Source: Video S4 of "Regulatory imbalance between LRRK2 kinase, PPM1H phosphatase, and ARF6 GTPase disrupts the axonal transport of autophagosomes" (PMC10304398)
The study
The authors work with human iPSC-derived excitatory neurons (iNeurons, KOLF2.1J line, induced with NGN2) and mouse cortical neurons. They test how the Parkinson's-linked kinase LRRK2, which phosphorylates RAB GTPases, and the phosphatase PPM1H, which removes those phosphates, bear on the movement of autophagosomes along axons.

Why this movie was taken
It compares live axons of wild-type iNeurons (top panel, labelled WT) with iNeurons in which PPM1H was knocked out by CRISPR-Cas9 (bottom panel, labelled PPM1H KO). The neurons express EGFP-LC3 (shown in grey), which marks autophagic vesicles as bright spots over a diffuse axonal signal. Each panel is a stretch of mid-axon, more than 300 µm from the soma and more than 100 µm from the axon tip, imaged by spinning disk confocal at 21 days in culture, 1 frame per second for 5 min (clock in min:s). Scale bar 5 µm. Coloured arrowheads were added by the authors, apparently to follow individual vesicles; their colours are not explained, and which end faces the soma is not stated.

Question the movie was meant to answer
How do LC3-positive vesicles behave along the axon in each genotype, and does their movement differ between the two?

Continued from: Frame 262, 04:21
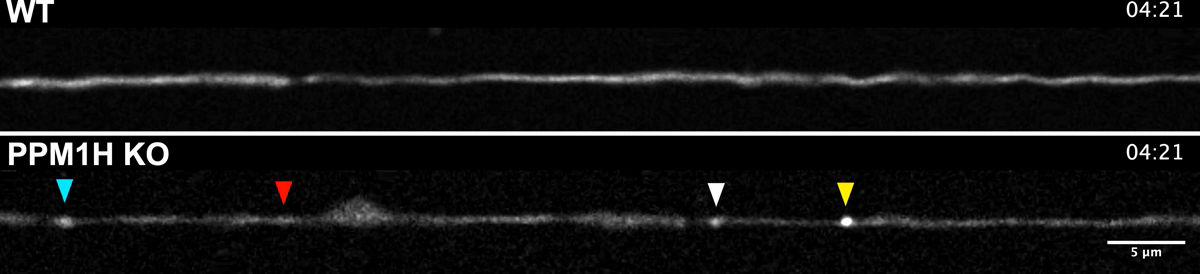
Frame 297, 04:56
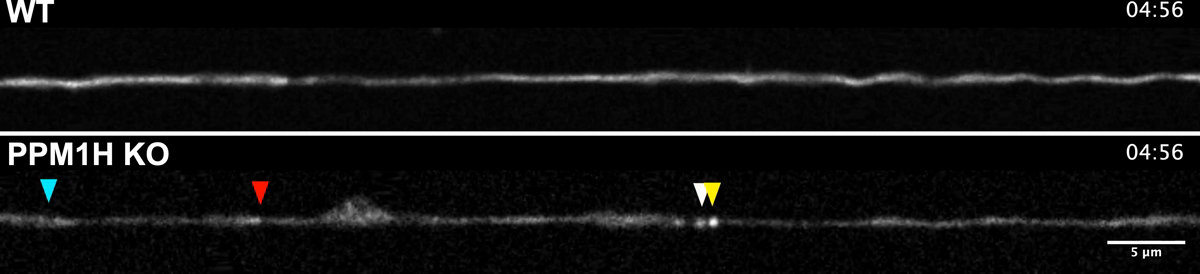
In the knockout axon, the bright newcomer loses its run, shuttles back and forth, and then runs into the long-stalled central vesicle. It covers about 4.5 µm by 04:27, then hovers for some 20 s while still about 3 µm away, so contact cannot be what first stopped it; weakened or opposed motors, or a poor stretch of track, fit better. While hovering it steps back twice by about 1 µm within 2 s (04:36-04:38 and 04:45-04:47), turning each time, which is what alternating motors would produce and more than a fixed tether would allow. From 04:47 it runs about 4 µm forward in 6 s and overlaps the central vesicle at 04:52-04:55. By 04:56 two LC3 puncta are separable again, about 0.7 µm apart, which argues against fusion.

The central vesicle has turned back, moving about 1 µm in the runners' direction and starting before the newcomer came close. My reading of its earlier creep as kinesin narrowly winning is therefore weaker: balanced bidirectional motors or a loose tether both remain possible.

The vesicle beyond the swelling creeps about 1.4 µm after 04:38. The earliest runner, parked for four minutes, starts to leave at about 04:55-04:56, and the spot it shared dims as it goes. Even long stalls are reversible. The wild-type segment still shows no distinct vesicle.

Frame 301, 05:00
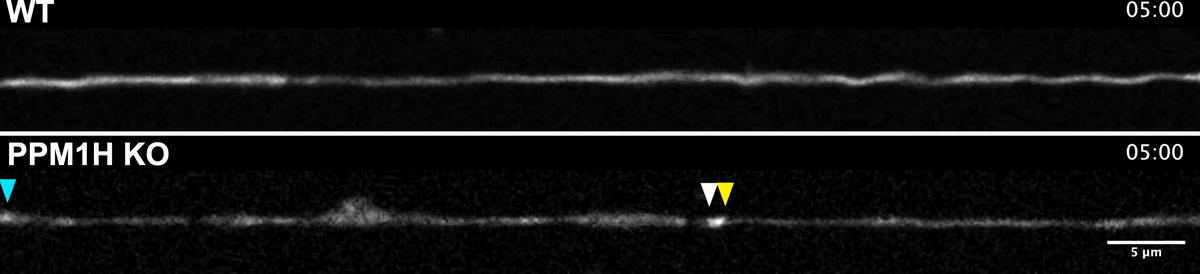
In the knockout axon, the two central vesicles reverse together, the first backward movement they share. The bright newcomer moves back about 1.2 µm in 2 s and the long-stalled vesicle roughly 1 µm, while the neighbouring thickened stretch stays put, so the axon itself has not shifted. Both then hold and start back, and their LC3 puncta overlap by 05:00, with no evidence of fusion. The newcomer had stepped back alone earlier by a similar distance, so reversal does not need the partner. Kinesin briefly outpulling dynein would fit, as the phospho-RAB model predicts, but moving as a pair could also mean a physical link or shared elastic tether.

The earliest runner escapes toward the segment's end, covering about 2.6 µm and slowing from 1.3 to 0.2 µm/s. A dimmer LC3 spot stays behind at its old stall site, close to the brightness of the spot that was there before it arrived. The vesicle was therefore probably parked beside another organelle for four minutes and left it behind. The vesicle beyond the swelling holds until its marker disappears; no departure is resolved.

The wild-type segment stays clear of distinct vesicles after two deliveries. The contrast supports poorly sustained knockout transport, but from few vesicles, and brief reversals occur in both axons.

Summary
Autophagosomes carry axonal cargo for degradation, and known work has dynein taking most of them along microtubules toward the soma while kinesin is restrained. EGFP-LC3 puncta report these vesicles over cytosolic LC3. In the wild-type axon, two vesicles crossed about 75 µm in the same direction (about 00:27-01:39 and 02:44-03:51), each averaging about 1.1 µm/s. They paused and sometimes slipped back (by 1-2 µm over 01:12-01:20, and by 1.4 µm at 03:08), but soon resumed their original direction. Broad, dim LC3 swells also drifted the same way at about 0.7 µm/s; their nature is unclear.

In the PPM1H KO axon, one faint vesicle crossed equally fast (00:24 to about 01:28), passing slower neighbours. The central vesicle stayed within about 2.5 µm for five minutes, drifting both ways. Its dim neighbour crept, then advanced in short, failing runs. The earliest vesicle ran about 10 µm by 00:54, parked where an LC3 spot already sat, and left only at about 04:55. A bright newcomer (from about 03:54) ran, hovered from 04:27 with two backward steps, met the central vesicle at 04:52, and reversed with it just before 05:00. Motors work without PPM1H, but engagement seems poorly sustained, probably through dynein-kinesin opposition.

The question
The movie answers partly. Wild-type vesicles made persistent net progress, with setbacks they recovered from within about 10 s (tracked at 00:54, 01:26 and 03:47). In the knockout, most vesicles alternated short runs with long stalls or slow creep. The central one hardly left its position (00:00, 03:47, 05:00), and the earliest barely moved between 01:26 and 03:47. So movement differs, mainly in how long vesicles fail to make progress, rather than in top speed or in whether they ever reverse; one knockout vesicle matched wild type.

The evidence is one axon per genotype, with two distinct wild-type and five knockout vesicles, some barely resolved. The soma is unmarked, so retrograde direction is inferred. In other work, hyperphosphorylated RABs recruit JIP4, which activates kinesin when ARF6 does not restrain it [PMC12312394]. Phospho-RABs, JIP4 and motors are not imaged here, so that mechanism is untested in this movie.

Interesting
1. Knockout vesicles differ within one axon: a faint one crossed freely while others stalled. Maturation state or RAB load may set sensitivity to PPM1H loss. The difference is clear, its cause a guess. Test: track LC3 with LAMP1 or an acidity sensor, then stain the same vesicles for phospho-RAB and JIP4.

2. The newcomer stepped back twice alone (04:36-04:38, 04:45-04:47), overlapped the central vesicle (04:52-04:55), separated, and then both moved back about 1 µm within 2 s (around 04:56-04:58). They may be physically linked or share a tether, or kinesin may have pulled both. I am fairly sure of the movements, unsure of their cause, and their separation argues against fusion. Test: two-colour imaging with lysosome and ER markers at higher speed, with and without LRRK2 inhibitor.

3. Vesicles slowed or stopped where other LC3 structures already sat: the earliest one parked on an existing spot at 00:54, and the faint runner slowed while overlapping neighbours (00:45-00:47, 01:23-01:25), then passed. Contact or a shared obstacle, such as a microtubule end, could explain it. The parking site is clear; confidence in the runner's slowing is low, because the vesicles are not resolved while they overlap. Test: map pauses against EB3 comets and stalled vesicles across many axons.

